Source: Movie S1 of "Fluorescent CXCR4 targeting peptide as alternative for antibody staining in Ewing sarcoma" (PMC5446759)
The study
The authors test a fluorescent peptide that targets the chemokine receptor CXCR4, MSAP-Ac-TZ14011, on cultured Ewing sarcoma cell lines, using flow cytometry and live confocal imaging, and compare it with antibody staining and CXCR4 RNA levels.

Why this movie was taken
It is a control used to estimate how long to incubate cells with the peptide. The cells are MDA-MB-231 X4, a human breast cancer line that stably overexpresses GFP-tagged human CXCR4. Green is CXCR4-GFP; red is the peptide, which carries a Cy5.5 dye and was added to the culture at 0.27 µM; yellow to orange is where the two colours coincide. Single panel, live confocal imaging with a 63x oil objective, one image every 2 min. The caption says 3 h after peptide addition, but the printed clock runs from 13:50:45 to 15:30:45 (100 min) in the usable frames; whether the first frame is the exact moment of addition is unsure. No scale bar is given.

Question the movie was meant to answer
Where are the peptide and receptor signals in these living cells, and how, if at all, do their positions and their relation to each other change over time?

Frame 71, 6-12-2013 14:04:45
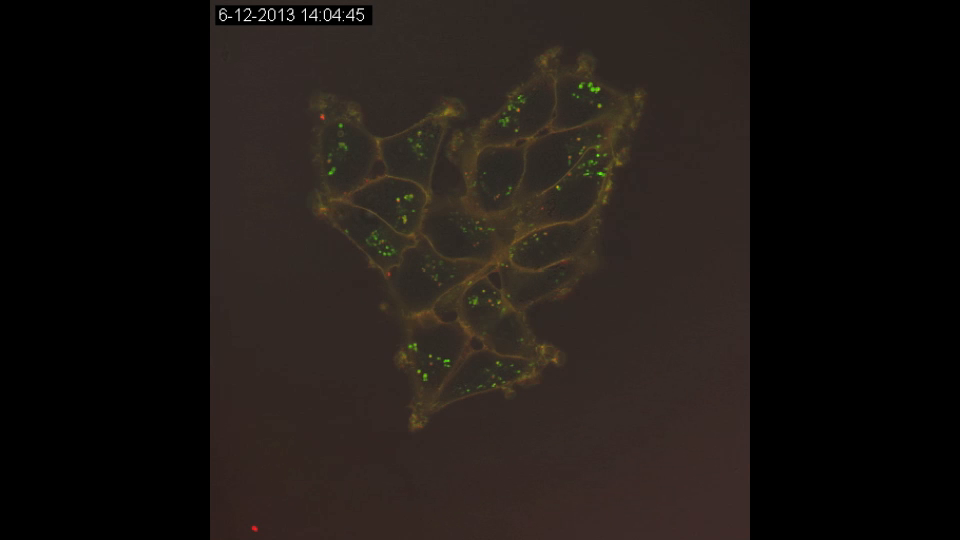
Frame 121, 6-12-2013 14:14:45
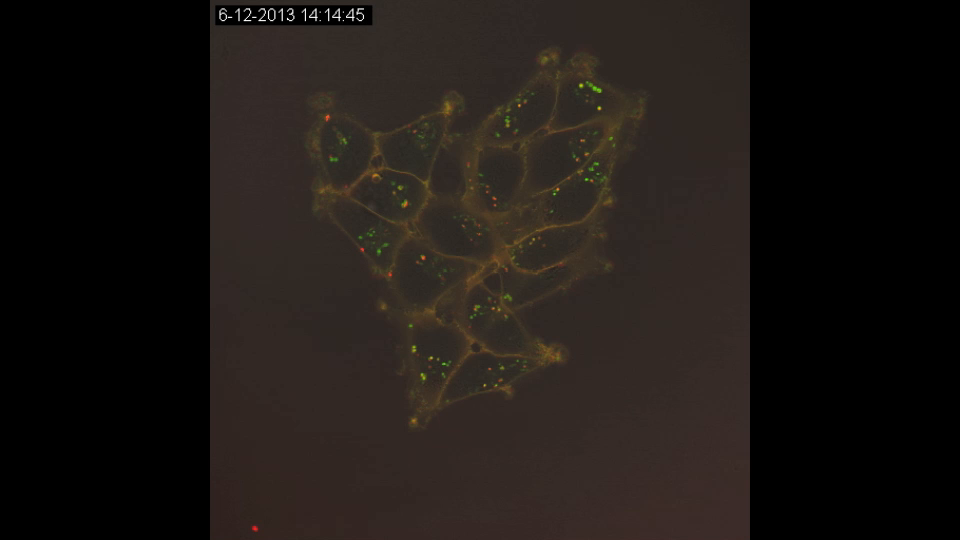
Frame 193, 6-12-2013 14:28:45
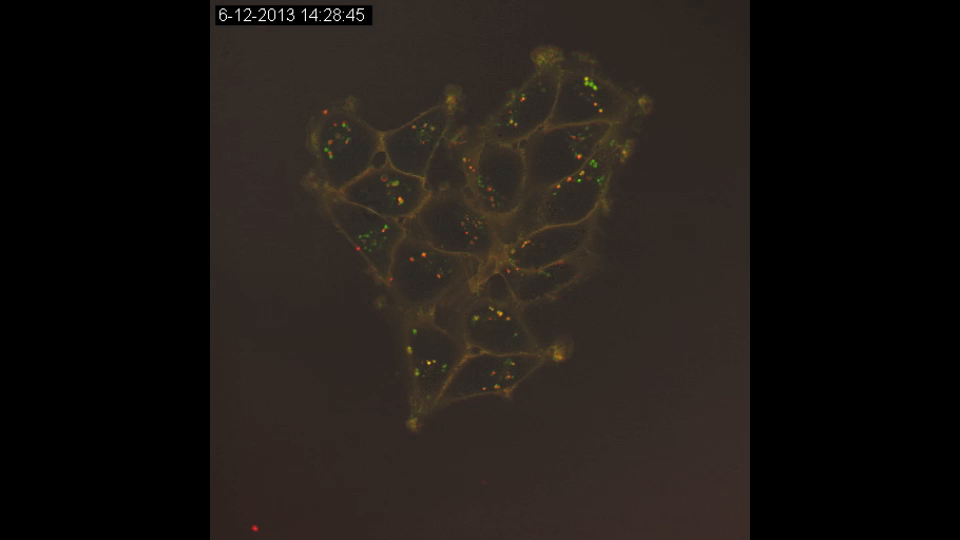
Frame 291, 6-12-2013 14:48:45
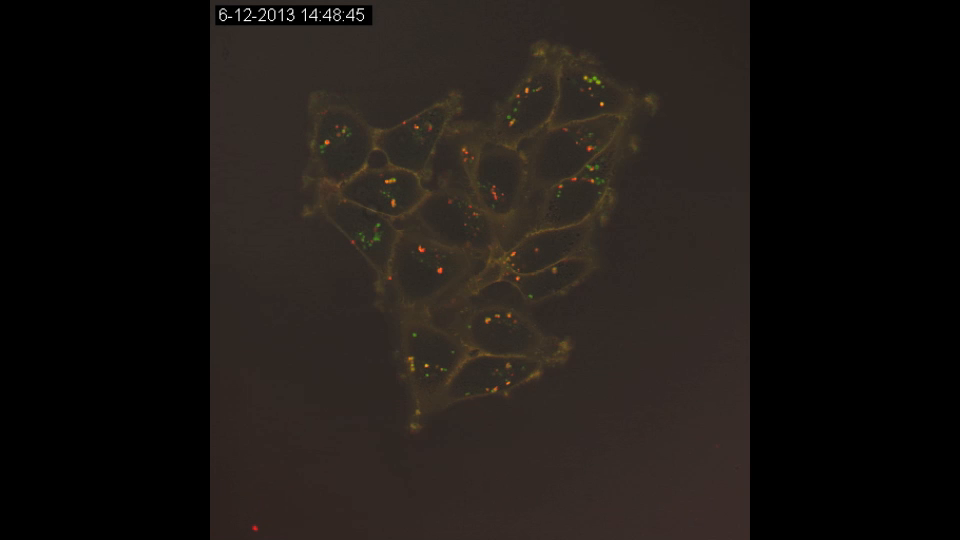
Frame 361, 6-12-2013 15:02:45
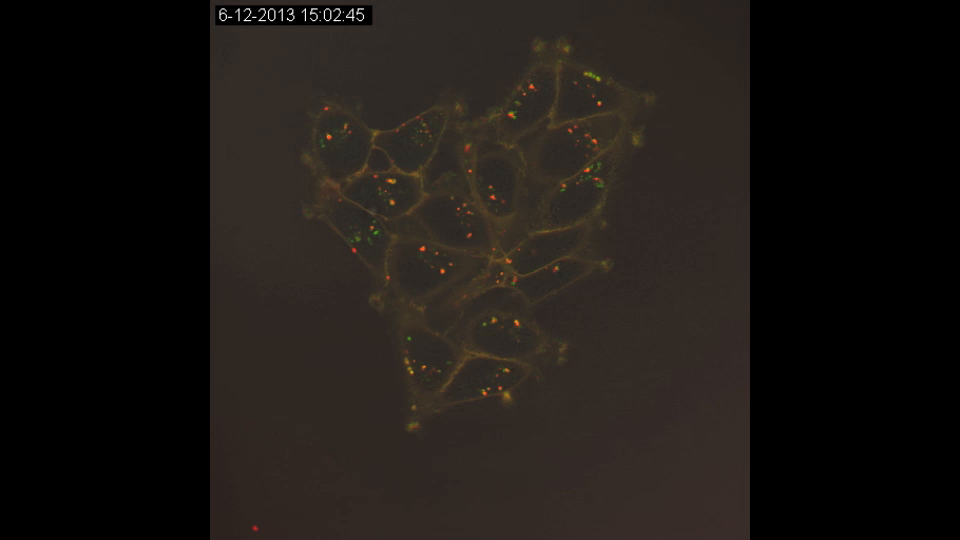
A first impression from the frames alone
Vesicular GFP falls after peptide arrives, while peptide plateaus and border GFP largely persists. Frames: the clusters pass from GFP-only to mixed to mostly peptide-dominated by about 15:00. Borders keep both signals, and the chain keeps most of its GFP, so uniform bleaching is a poor explanation. Known: GFP is dimmed by acid and Cy5.5 much less so. Inference: incoming traffic may move old receptor into degradative or acidic compartments, or receptor may recycle to the surface and leave peptide behind. An antagonist-type peptide that drains an internal receptor pool would not be expected from simple surface labelling, but the movie has no peptide-free control.

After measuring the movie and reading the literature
Receptor glow in vesicles halves during peptide uptake
Over about 100 minutes with a red CXCR4-binding peptide, the green receptor signal in internal vesicles fell in all 14 cell regions measured, by about half in total, while cell borders dimmed by only about a fifth to a quarter; with no peptide-free recording, the cause is untested.

No recording without peptide exists, so whether the peptide causes anything here is untested. What follows concerns one colony.

In these breast cancer cells CXCR4-GFP lies at borders and in bright internal vesicles. Red peptide labels borders at once and later appears in vesicles. The reader claimed that vesicles lose green after peptide arrives, that peptide levels off, and that borders and a bright chain keep their green, making bleaching unlikely.

The core holds. Of 51 distinct images, the last is unusable. Vesicle GFP fell in 14 of 14 cell regions, to 0.50 in total (interval 0.44-0.56), and stayed at 0.50-0.52 across analysis settings. Vesicle peptide rose in 13 of 14 and was flat from about 48 min. Colony borders kept 0.79 of their GFP. 

Several measurements go against the reader. GFP is already down 15% at 12 min and 27% at 24 min; peptide changes first in 7 of 14 cells, GFP first in the other 7. Cells gaining more peptide do not lose more GFP; the weak trend is opposite. The chain's cell ends at 0.56, ordinary among the 14; it looked spared because it began brightest.

One goes against my own first reading. Measured cell by cell, borders keep a median 0.72. Vesicles fell more than their own border in 13 of 14, but clearly so in only 10 of 14. I therefore claim a vesicle excess for most, not all, cells.

Bleaching of border size, simulated in each cell, leaves 0.72-0.78, and all 14 fall below it, or 13 at the strictest threshold. Border red and green decline together, and vesicle loss slows. Yet borders can be resupplied and an old vesicle pool may not be, so bleaching could mimic a vesicle-specific loss. Focus wobble adds to this.

I favour ordinary turnover of an old receptor pool with peptide retained, at about 50%, and bleaching as main cause at about 35%. Digestion, acid dimming and exit cannot be separated; no net return to borders is seen.

The paper describes joint internalisation, and Fig. 3A,B pictures green vesicles becoming mostly red without remark; Figs 1 and 2 and both tables add no time course. Constitutive CXCR4 entry is known. What is left as new is the measurement alone.

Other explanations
1. Photobleaching, showing more in vesicles because border receptor is replenished: about 35% as main cause, very likely a part. For: imaging every 2 min with GFP excited at 488 nm, immediate onset, 14 of 14 regions, no link to peptide uptake, similar border loss in 4 of 14. Against: slowing loss (though a small decline continues) and constant border red/green; neither decisive. Needed test: laser-dose series; not available.
2. Focus drift or flattening: about 10% as main cause, likely a part. For: chain partly recovers; border red and green fall together. Against: red vesicle counts stay about 112-150 after the first image (89) and red per vesicle rises in the same plane; no collapse of fine contrast before the last image.
3. Peptide-driven degradation or acidification (the reader's idea; overlaps the best explanation): about 15%. For: peptide and GFP share vesicles; peptide persists. Against: peptide first in only 7 of 14 cells; no negative relation with uptake. Needed tests: no-peptide control, bafilomycin; not available.
4. Recycling to the surface: below 10%. Against: border and colony GFP fall (0.79, 0.73); other planes unseen.
5. GFP-to-Cy5.5 energy transfer: below 5% (poor overlap, opposite membrane faces: established knowledge).
6. Thresholds, unmixing, clipping: unlikely; 0.50-0.52 under all settings tried. Unknown display gamma could still distort ratios.

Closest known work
NEAREST: PMC5446759 (source, opened): same cells, peptide and movie; reports joint internalisation and pictures the green-to-red change. Left as new: only the numbers, i.e. vesicle GFP falling in 14 of 14 regions from the start, more than colony borders.
PMC3543428 (opened at passages): same peptide; cytoplasmic 24 h after injection in mouse tumours; no GFP receptor or time course.
PMC4911081 (opened at passages): CXCR4 internalises without ligand at about 12% per hour; its introduction says CXCR4 recycles poorly and is degraded. No labelled T140-type peptide, no vesicle GFP.
PMC4065074 (opened at passages): CXCR4 largely internal, in early, recycling and lysosomal compartments; antibody work in mesenchymal stem cells.
PMC10987480 (opened at passages): antagonists including the T140 analogue CVX15 tested against CXCL12-driven CXCR4-EGFP entry; no labelled antagonist followed.
PMC5037861 (opened at passages): Cy7 antagonist on B2 receptor-GFP essentially stays on the membrane for 30 min; different receptor.
PMC9385206 (abstract opening only): GFP degraded in lysosomes while a red protein accumulates. PMC6032295 (abstract opening only): most fluorescent proteins lose signal in acid.

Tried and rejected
Chain as bleaching control: its GFP falls like other cells. Peptide dose relation across cells: absent or reversed, also without cells 12 and 13. Peptide before GFP loss: 7 of 14, so no order. Threshold, unmixing and clipping artefacts: do not explain the fall; my earlier worry that clipping flattens the red curve is withdrawn. Uniform dimming of border size: simulated, insufficient. Visible recycling to borders: none. First per-cell run gave no output; redone as a check. Caveats: hand-placed, interpolated cell regions, one (10+11) covering two cells; per-cell borders use 150 ridge pixels, are noisy and can be shared by neighbours; single colony; compressed 8-bit RGB.

